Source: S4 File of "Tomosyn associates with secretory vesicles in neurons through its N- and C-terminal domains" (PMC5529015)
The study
The authors examine where tomosyn, a cytosolic regulator of secretion with no membrane anchor, is found in cultured mouse hippocampal neurons, and which parts of the protein determine its distribution. They express full-length, truncated or mutated versions tagged with EYFP.

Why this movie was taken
It shows one construct of that series, "Tail-CC", a tomosyn-1 fragment that lacks the large N-terminal WD40 domain and keeps the tail and the C-terminal coiled-coil (SNARE) domain. Green is the EYFP-tagged fragment; red is synapsin-mCherry, used as a synaptic vesicle marker. Both were delivered by lentivirus. Neurons were filmed at about 14-15 days in culture, in medium that blocks excitatory transmission; they appear to be wild type, though the caption does not say so. Single panel, two colours merged, the channels acquired one after the other. 60 frames at 1 frame per second. No scale bar or clock is visible. Axons and dendrites are not distinguished.

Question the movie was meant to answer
How is this tomosyn fragment distributed along neurites, and how do its signal and the synapsin signal behave relative to each other over time?

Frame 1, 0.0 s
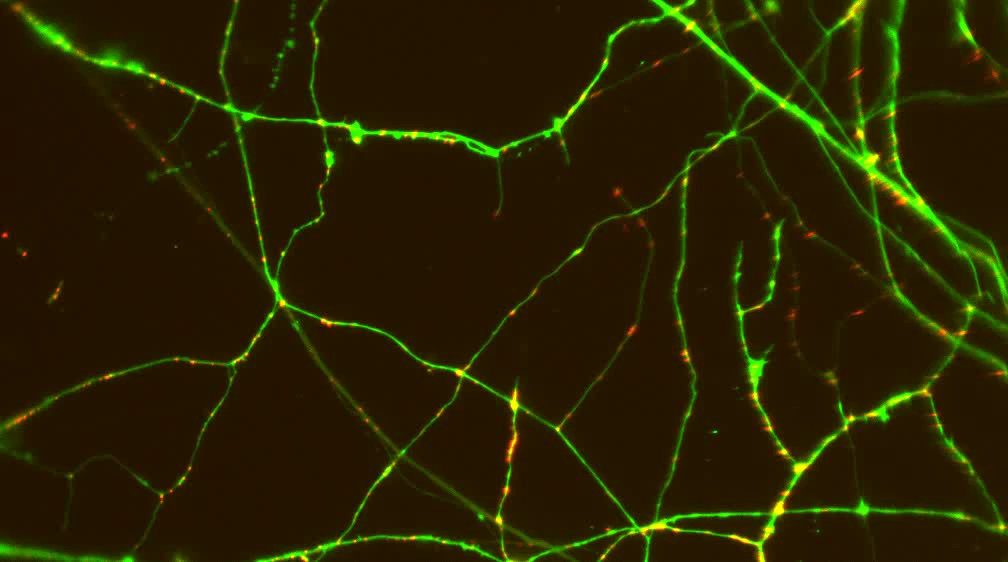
These hippocampal neurons, two weeks in culture, have built a mesh of crossing axons and dendrites in which axons hold synaptic vesicles in clusters at presynaptic boutons. Synapsin binds those vesicles and reports the clusters. Tomosyn is soluble; from other work, its coiled-coil SNARE domain pairs with syntaxin-1 and SNAP-25 in complexes that cannot drive fusion, which limits vesicle priming. Tail-CC keeps that domain but lacks the WD40 region, so the movie tests whether the remainder can still gather at vesicle clusters or travel with them, or instead spreads through the neurite.

At this moment Tail-CC runs almost continuously along most neurites, into fine branches, and is strongest in thick processes and swellings, as expected of a protein spread through cytosol or along membrane. Synapsin is mostly confined to separate spots strung along the same processes. Many spots lie on Tail-CC-rich neurites, but thicker varicosities could raise Tail-CC there without specific binding. A few thin processes carry clear synapsin spots with little Tail-CC, probably axons from cells expressing less of the fragment, so a vesicle cluster alone does not guarantee strong Tail-CC signal. Small offsets between markers may reflect sequential acquisition. One frame cannot separate resting boutons from vesicle packets in transit.

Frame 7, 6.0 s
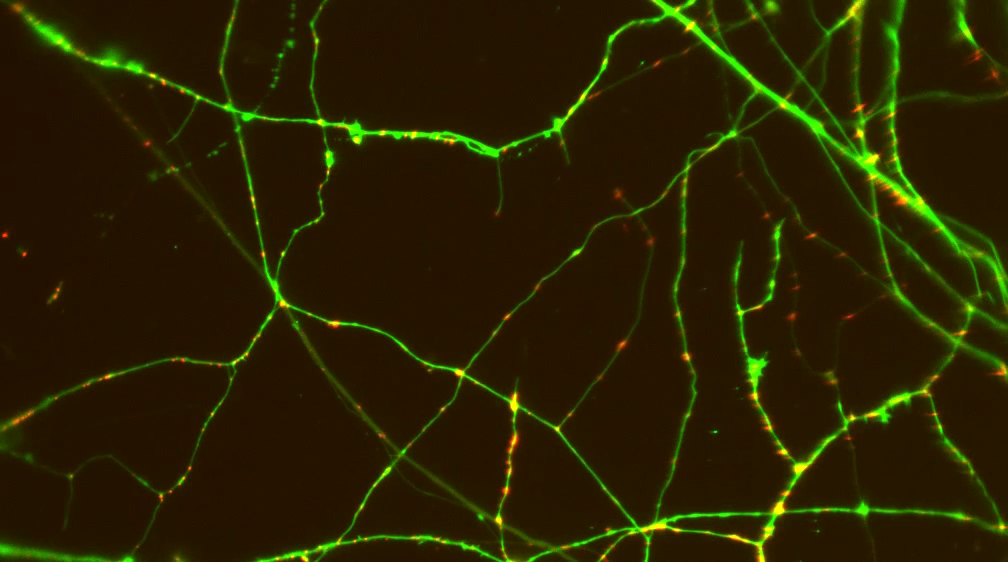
A minority of synapsin-marked vesicle packets are now travelling along the neurites, while most clusters hold their place as expected of resting boutons. In the dense bundle, one packet barely moves for 2 s, then advances steadily toward a larger, stationary cluster on the same process. On a thin process poor in Tail-CC, another runs steadily for about five seconds and then stops. Others shift along their own tracks, two of them in the same direction on a dim thick process. This directed, stop-and-go movement points to active transport, probably the exchange of vesicles between boutons known from other work. Kinesin or dynein on microtubules could drive it, but recycling vesicles have been reported to travel along axons mainly by actin-based bouts (PMC7578807), and the movie reports no motor or track. Direction relative to the cell body cannot be read here.

Tail-CC keeps nearly the same continuous distribution, yet a faint Tail-CC peak moves with several packets, easiest to see on the dim processes. Most of the fragment is therefore a diffuse pool, and a small part probably rides on the vesicles, although some spill-over of synapsin signal cannot be excluded.

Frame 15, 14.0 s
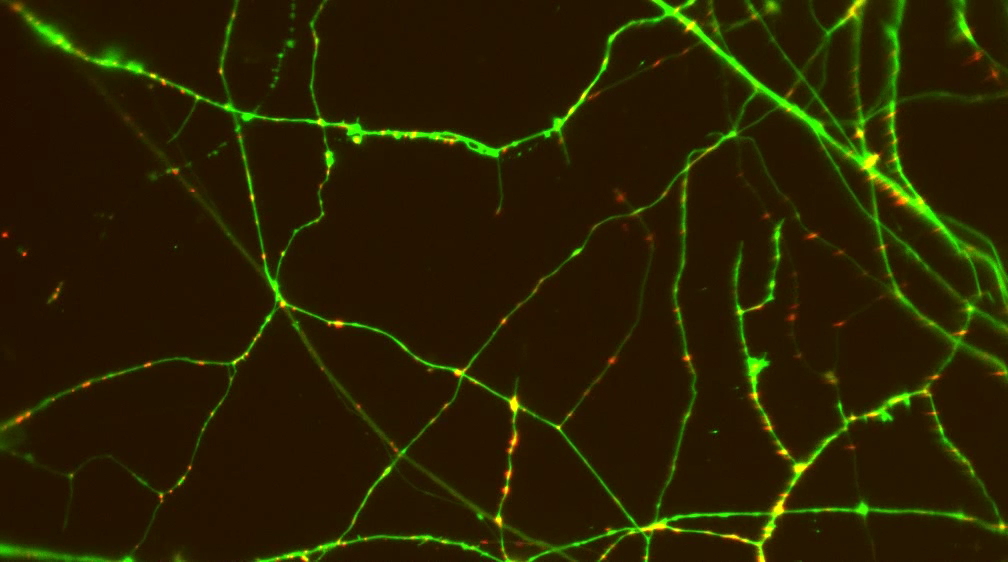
The synapsin-marked vesicle packet advancing in the dense bundle reaches the stationary cluster on its process at 9-10 s but is not captured there. By 11 s it lies clear on the far side, and by 12-13 s it settles against the next large cluster, where several processes cross. A bouton can evidently be passed as well as joined, so a brief overlap does not show capture.

Other packets switch between pausing and running. On a faint process, one that paused from about 4 s sets off again at 10 s and advances steadily toward a branch or crossing point. From about 12 s a much weaker packet runs the opposite way along the same process. Another moves in a short step at 8-10 s, then nearly stalls, and one on a beaded faint process leaves its resting place at about 12 s. Such sustained runs are hard to explain by diffusion alone.

Tail-CC stays continuous overall, but a faint Tail-CC peak keeps pace with the packet that resumed its run. The weak opposite mover carries more Tail-CC relative to synapsin than its bright neighbour, which simple spill-over of one marker into the other would not readily give. A small vesicle-borne fraction on top of the diffuse pool is the better reading.

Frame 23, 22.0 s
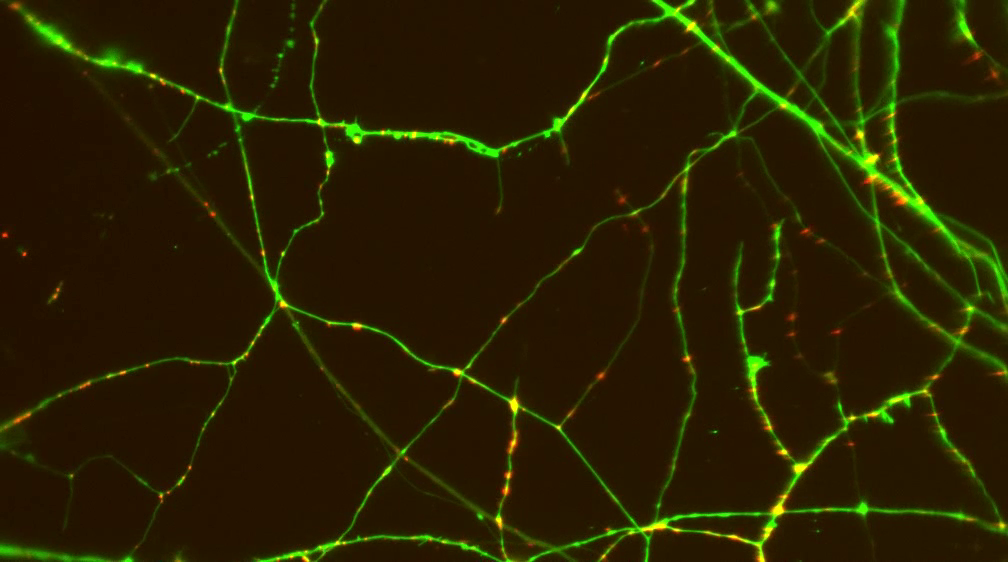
Transport of synapsin-marked vesicles continues at different paces, with packets moving in several directions while most boutons hold their clusters. On a dim thick process a faster packet catches a slower one ahead of it at 19-20 s. The two cannot be told apart for about two seconds, then one runs on while the other stays at the meeting place. On the beaded faint process, the packet that set off earlier reaches a bright cluster at about 15 s, and a packet leaves its far side and stops farther on by 18 s. In the dense bundle, the packet paused at the large crossing cluster comes free at 20-22 s. Packets can therefore meet without fusing for good.

Other packets stop or shorten their gaps. One shifts abruptly at a bend between 15 and 17 s, then stalls. Two on a faint process move the same way, but the leader stops sooner and the trailing one closes about half of the gap. Local tethering or motor release probably causes both. One bright packet creeps steadily away from a large crossing.

Tail-CC stays continuous along these paths, with no gap or surge. On the bright neurite beyond the large crossing, the creeping packet carries its own Tail-CC peak, which shifts with it and so is not just overlap with a fixed varicosity.

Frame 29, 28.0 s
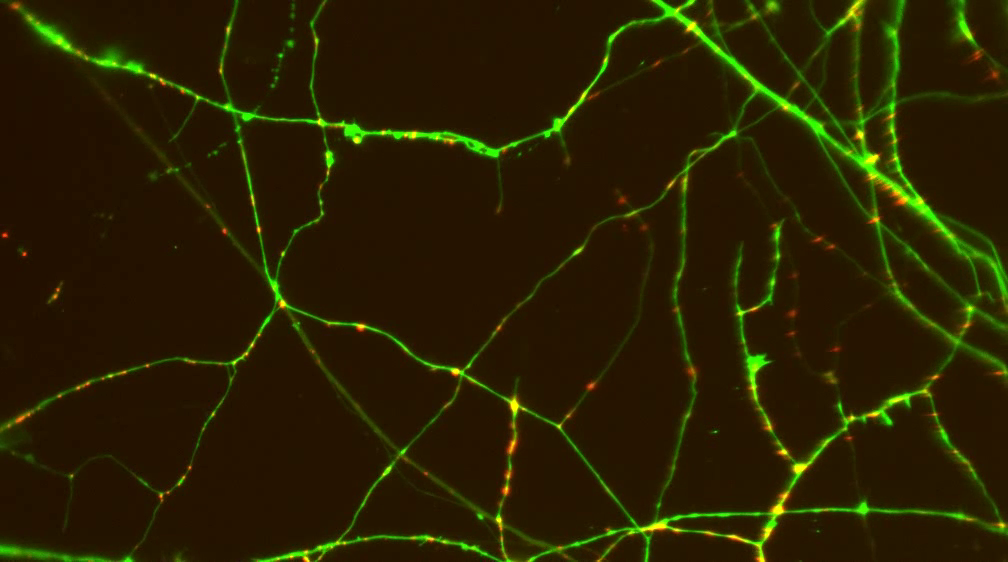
Several synapsin-marked vesicle packets switch between pausing and running, each on its own schedule, so transport is probably controlled locally on each packet rather than by a signal shared across the culture. The packet that came free of the large crossing cluster now leaves the dense bundle along a Tail-CC-rich side neurite, moving from about 21 s. It is probably the one that earlier passed the stationary cluster, so its stay in the bundle was a pause of about nine seconds. On a faint process another stays put until 25 s, then advances steadily toward the junction ahead. Two others do the opposite, moving mainly between 23 and 26 s and then nearly stalling.

The pair on the faint process turns round. Both had been moving one way, and from 22-24 s both travel back the other way without merging. Reversal on one process suggests a switch between opposing motors, or a return along a differently oriented track.

Tail-CC along the side neurite neither thins nor surges, but a faint Tail-CC peak leaves the bundle with the packet. It sits slightly behind synapsin in the direction of travel, as expected if the two markers travel together and are imaged a fraction of a second apart.

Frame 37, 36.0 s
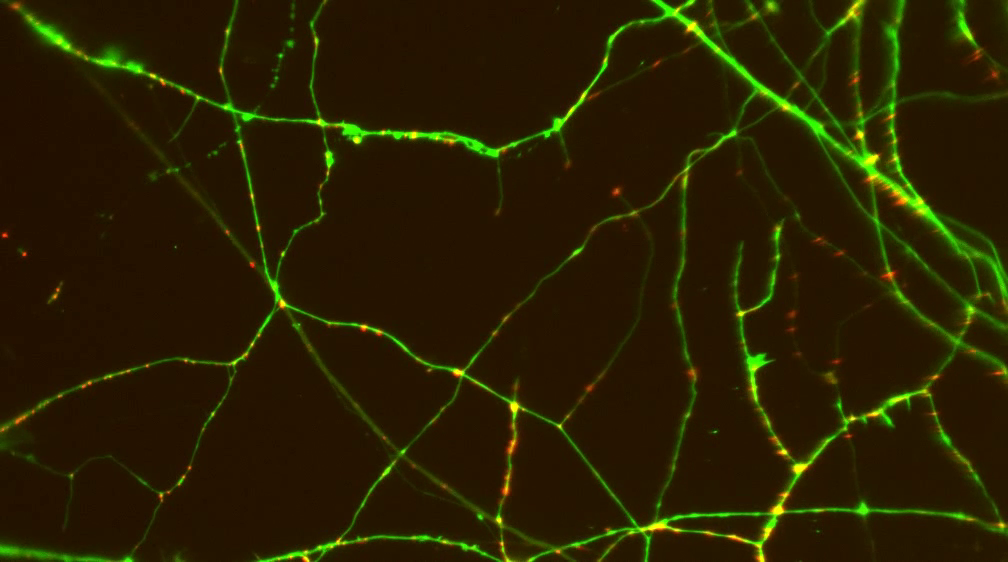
The synapsin-marked packet that left the dense bundle keeps travelling away from it along the Tail-CC-rich neurite, in bursts: it slows at 28-29 s, runs until about 31 s, slows, then advances again from 33 s. A second packet moves steadily down the upright neurite toward the bundle, on the same line of travel as the first. From about 31 s a weaker packet enters from the far end of the side neurite and heads toward the bundle, so traffic on this line runs both ways. On the dim thick process, one nears the large crossing. The packet heading for a junction on a faint process stalls short of it from about 31 s, probably because its motors disengaged or it was tethered.

Some synapsin clusters also separate. In the pair on a faint process, one moves ahead by 32 s while its partner stays put, then turns back toward it. The packet creeping away from the large crossing resolves into two spots by 36 s, through splitting or the parting of two overlapping packets.

Tail-CC stays continuous, and faint Tail-CC peaks travel with both the outbound packet and the inbound one. They lie behind synapsin in opposite senses for opposite directions, so they follow the packets rather than a fixed feature of the neurite.

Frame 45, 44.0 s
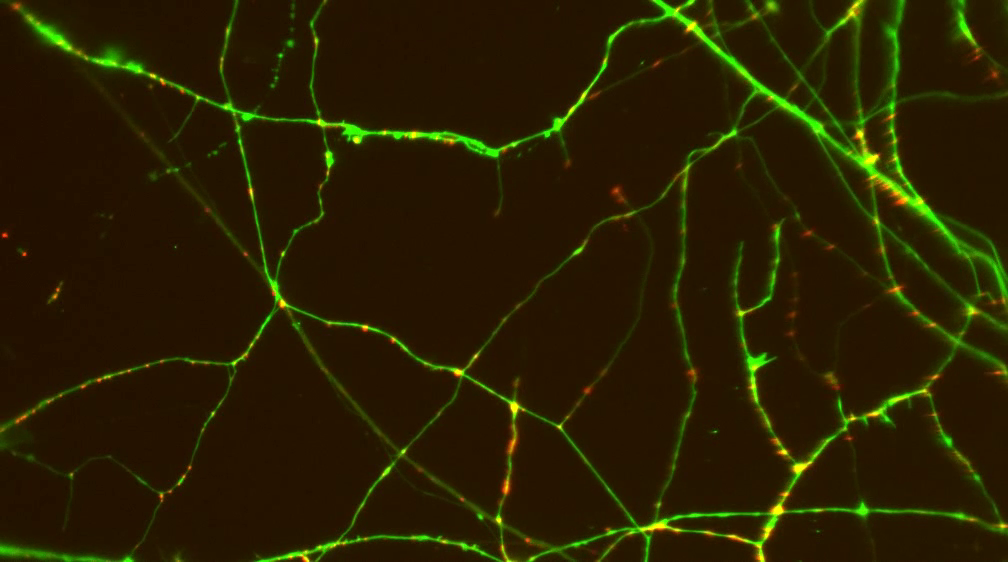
Synapsin-marked vesicle packets again meet larger clusters, and at least one passes straight through. On a faint process, one reaches a swelling by about 40 s and cannot be told apart from it until 42 s, but at 43-44 s it emerges on the far side and runs on. This was a pause of a few seconds rather than capture at a bouton. Traffic running down the upright neurite toward the dense bundle reaches the stationary cluster just short of it at about 40-43 s.

Other packets separate. Of the two spots resolved earlier beyond the large crossing, one has moved ahead while its partner stays put, so they can be transported independently. The two packets on a faint process, both now heading back the way they came, alternate: the trailing one closes up at 39-41 s, then the leader pulls away, which suggests local control of motors or tethering. The long-range mover from the bundle creeps, with somewhat faster movement from 41 s, while the weaker inbound packet comes steadily toward it.

Tail-CC stays continuous and does not build up where packets pause. Faint Tail-CC peaks go with the long-range mover and the inbound packet, so a small fraction seems to travel with vesicles while most of the fragment's distribution does not depend on them.

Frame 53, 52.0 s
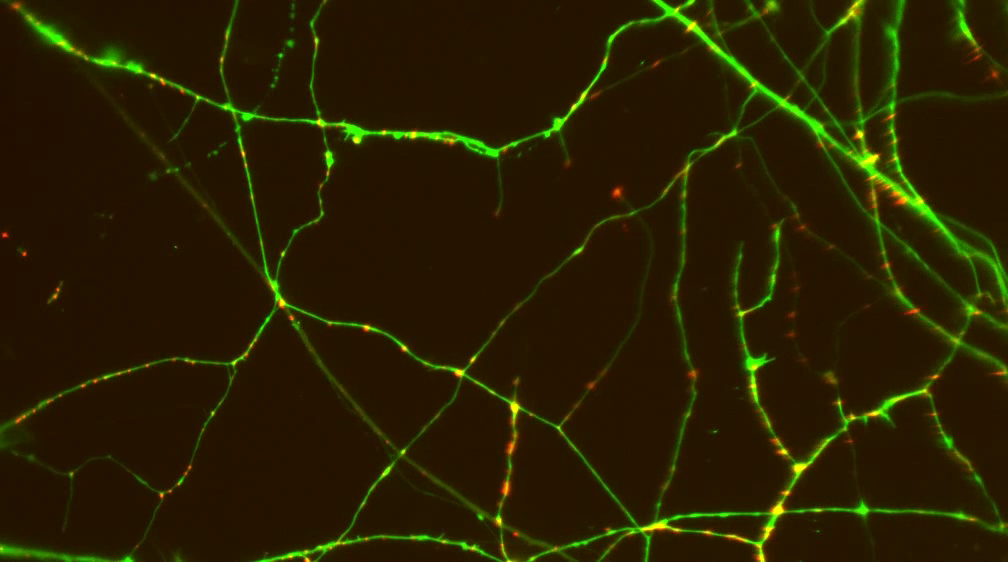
Two synapsin-marked packets pass each other on one neurite. The packet that left the dense bundle creeps outward, meets the weaker inbound packet at about 46-47 s, makes little progress from 47 to 50 s, then takes a faster step after 51 s. The inbound packet, which had been approaching from the far end, emerges on the bundle side and keeps heading toward the bundle. Neither visibly stops the other for long, so opposite transport shares the neurite, probably through different motors or on separate axons lying together. Near the bundle, synapsin brightens at the start of the side neurite at 50-51 s, perhaps as another outbound packet gathers there.

On the faint process, the packet that passed the swelling reaches a Tail-CC-rich stretch near the bright junction by 46-47 s and stays there. On the dim thick process, the faster packet reaches the large crossing at about 46 s and becomes inseparable from it. The leader beyond the large crossing edges farther from its stationary partner.

Tail-CC keeps its continuous background through these opposite movements. A faint Tail-CC peak accompanies the long-range mover, and as the two packets cross their Tail-CC signals cannot be assigned separately.

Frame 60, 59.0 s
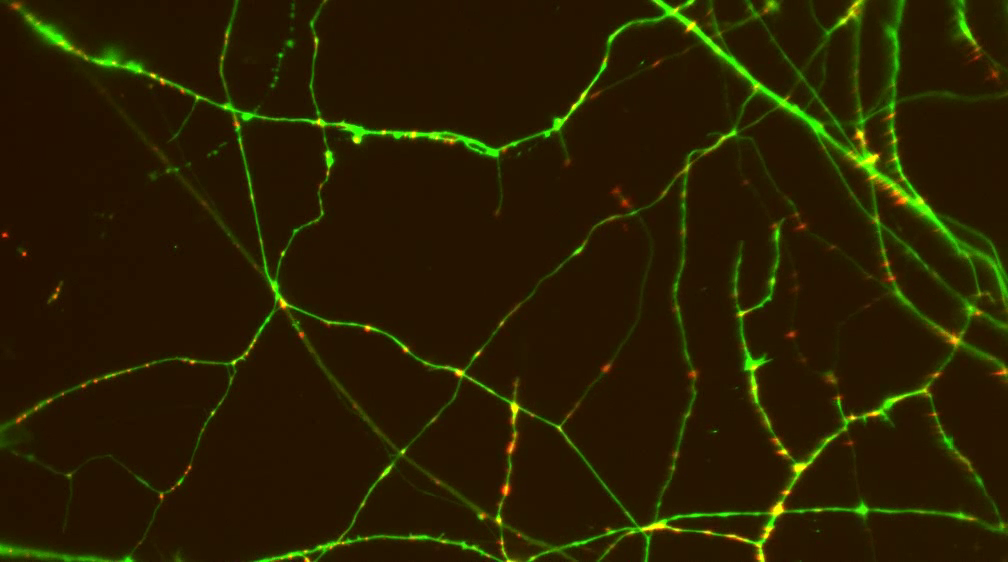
Synapsin-marked vesicle packets keep running, stopping and meeting to the end of the movie. The long-range mover makes a last sustained run until about 56-57 s, then nearly stalls where its neurite crosses another, probably at a bouton or cytoskeletal obstacle. Behind it, the weaker inbound packet meets a fresh outbound one, which left the bundle edge at about 52 s, at 55-56 s. Synapsin brightens there, moves outward and resolves into two spots by 59 s, so the inbound packet probably joined the outbound one or was turned back with it.

On the beaded faint process, a cluster that had held its place for most of the movie leaves at about 53 s and joins its neighbour by 55-56 s, so a resting cluster can move as one packet. On another faint process, the packet that had stalled short of a junction since about 30 s moves back the way it came from about 51 s.

Tail-CC stays continuous, and faint Tail-CC peaks move with the long-range mover and the reversing packet. Where the long-range mover stalls, crossing neurites add their own Tail-CC, so local recruitment cannot be claimed. Over the minute, Tail-CC behaves mostly as a diffuse pool, with a small fraction that probably rides on vesicle packets.

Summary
Axons of these neurons keep synaptic vesicles in clusters at boutons and exchange some along the neurite by active transport. Synapsin showed most clusters holding their place while a minority of packets ran, paused, met and reversed. One packet passed a stationary cluster in the dense bundle at 10-11 s, paused at a larger cluster nearby, and was probably the one that left from about 21 s, travelled outward in bursts and nearly stalled at a crossing after 56 s. A weaker packet came the other way from about 31 s and passed it at 46-47 s. Another packet passed through a swelling at 40-44 s. Beyond the large crossing, a creeping packet resolved into two by 36 s. Each followed its own schedule, which suggests local control by motors and tethers. Kinesin or dynein may drive these runs, but actin-based movement of recycling vesicles has also been reported (PMC7578807). Tail-CC filled most neurites continuously, fading evenly by about 13-18%, probably through bleaching. On this background, faint Tail-CC peaks travelled with many packets.

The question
The movie answers this partly. Tail-CC is nearly continuous along neurites, strongest in thick processes and swellings, whereas synapsin is punctate (0–59 s). Along most neurites checked, Tail-CC is locally higher at synapsin clusters, though thicker varicosities would also give this, and some faint processes carry synapsin with little Tail-CC. Most Tail-CC stays in place while packets move, but a small peak moves with them, both outward and inward (for example 22–46 s on the side neurite). It lies behind synapsin by an amount that grows with speed and flips with direction, equal to about 0.2 s of travel. That fits two markers moving together but imaged in turn, and argues against mere mixing of the displayed signals. The Tail-CC to synapsin ratio also differs several-fold between packets, which fits real cargo better than constant crosstalk, but mCherry light leaking into the EYFP exposure is not excluded. In the companion full-length movie the moving tomosyn signal is larger relative to synapsin, but expression and display scaling may differ, so the WD40 domain's contribution cannot be measured here.

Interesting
1. A synapsin packet on a faint process advanced toward a junction until about 30 s, stalled, then moved back along its path from about 51 s. Continuous tracking supports one packet that reversed, and a pair on another faint process reversed together at 22–24 s. Confidence in reversal is high, in its cause low. A switch between opposing motors or tracks could explain it. Kymographs with a microtubule plus-end marker and actin or microtubule disruption would test this.

2. Tail-CC fills short protrusions on thicker neurites, some of which extend, retract or sharpen between 0 and 59 s. These may be dendritic spines or filopodia, which would place the fragment in dendrites as well as axons. Confidence in the shape change is high, in the identity low. MAP2 and ankyrin-G staining, plus an actin reporter, would test it.

3. A few thin neurites carry Tail-CC in separate beads with little synapsin and barely change. They may be degenerating, or naturally varicose with narrow links. Confidence is low. A soluble fill, a membrane dye and photobleaching of single beads would show whether they remain connected, and neurons expressing EYFP alone would show whether the fragment matters.

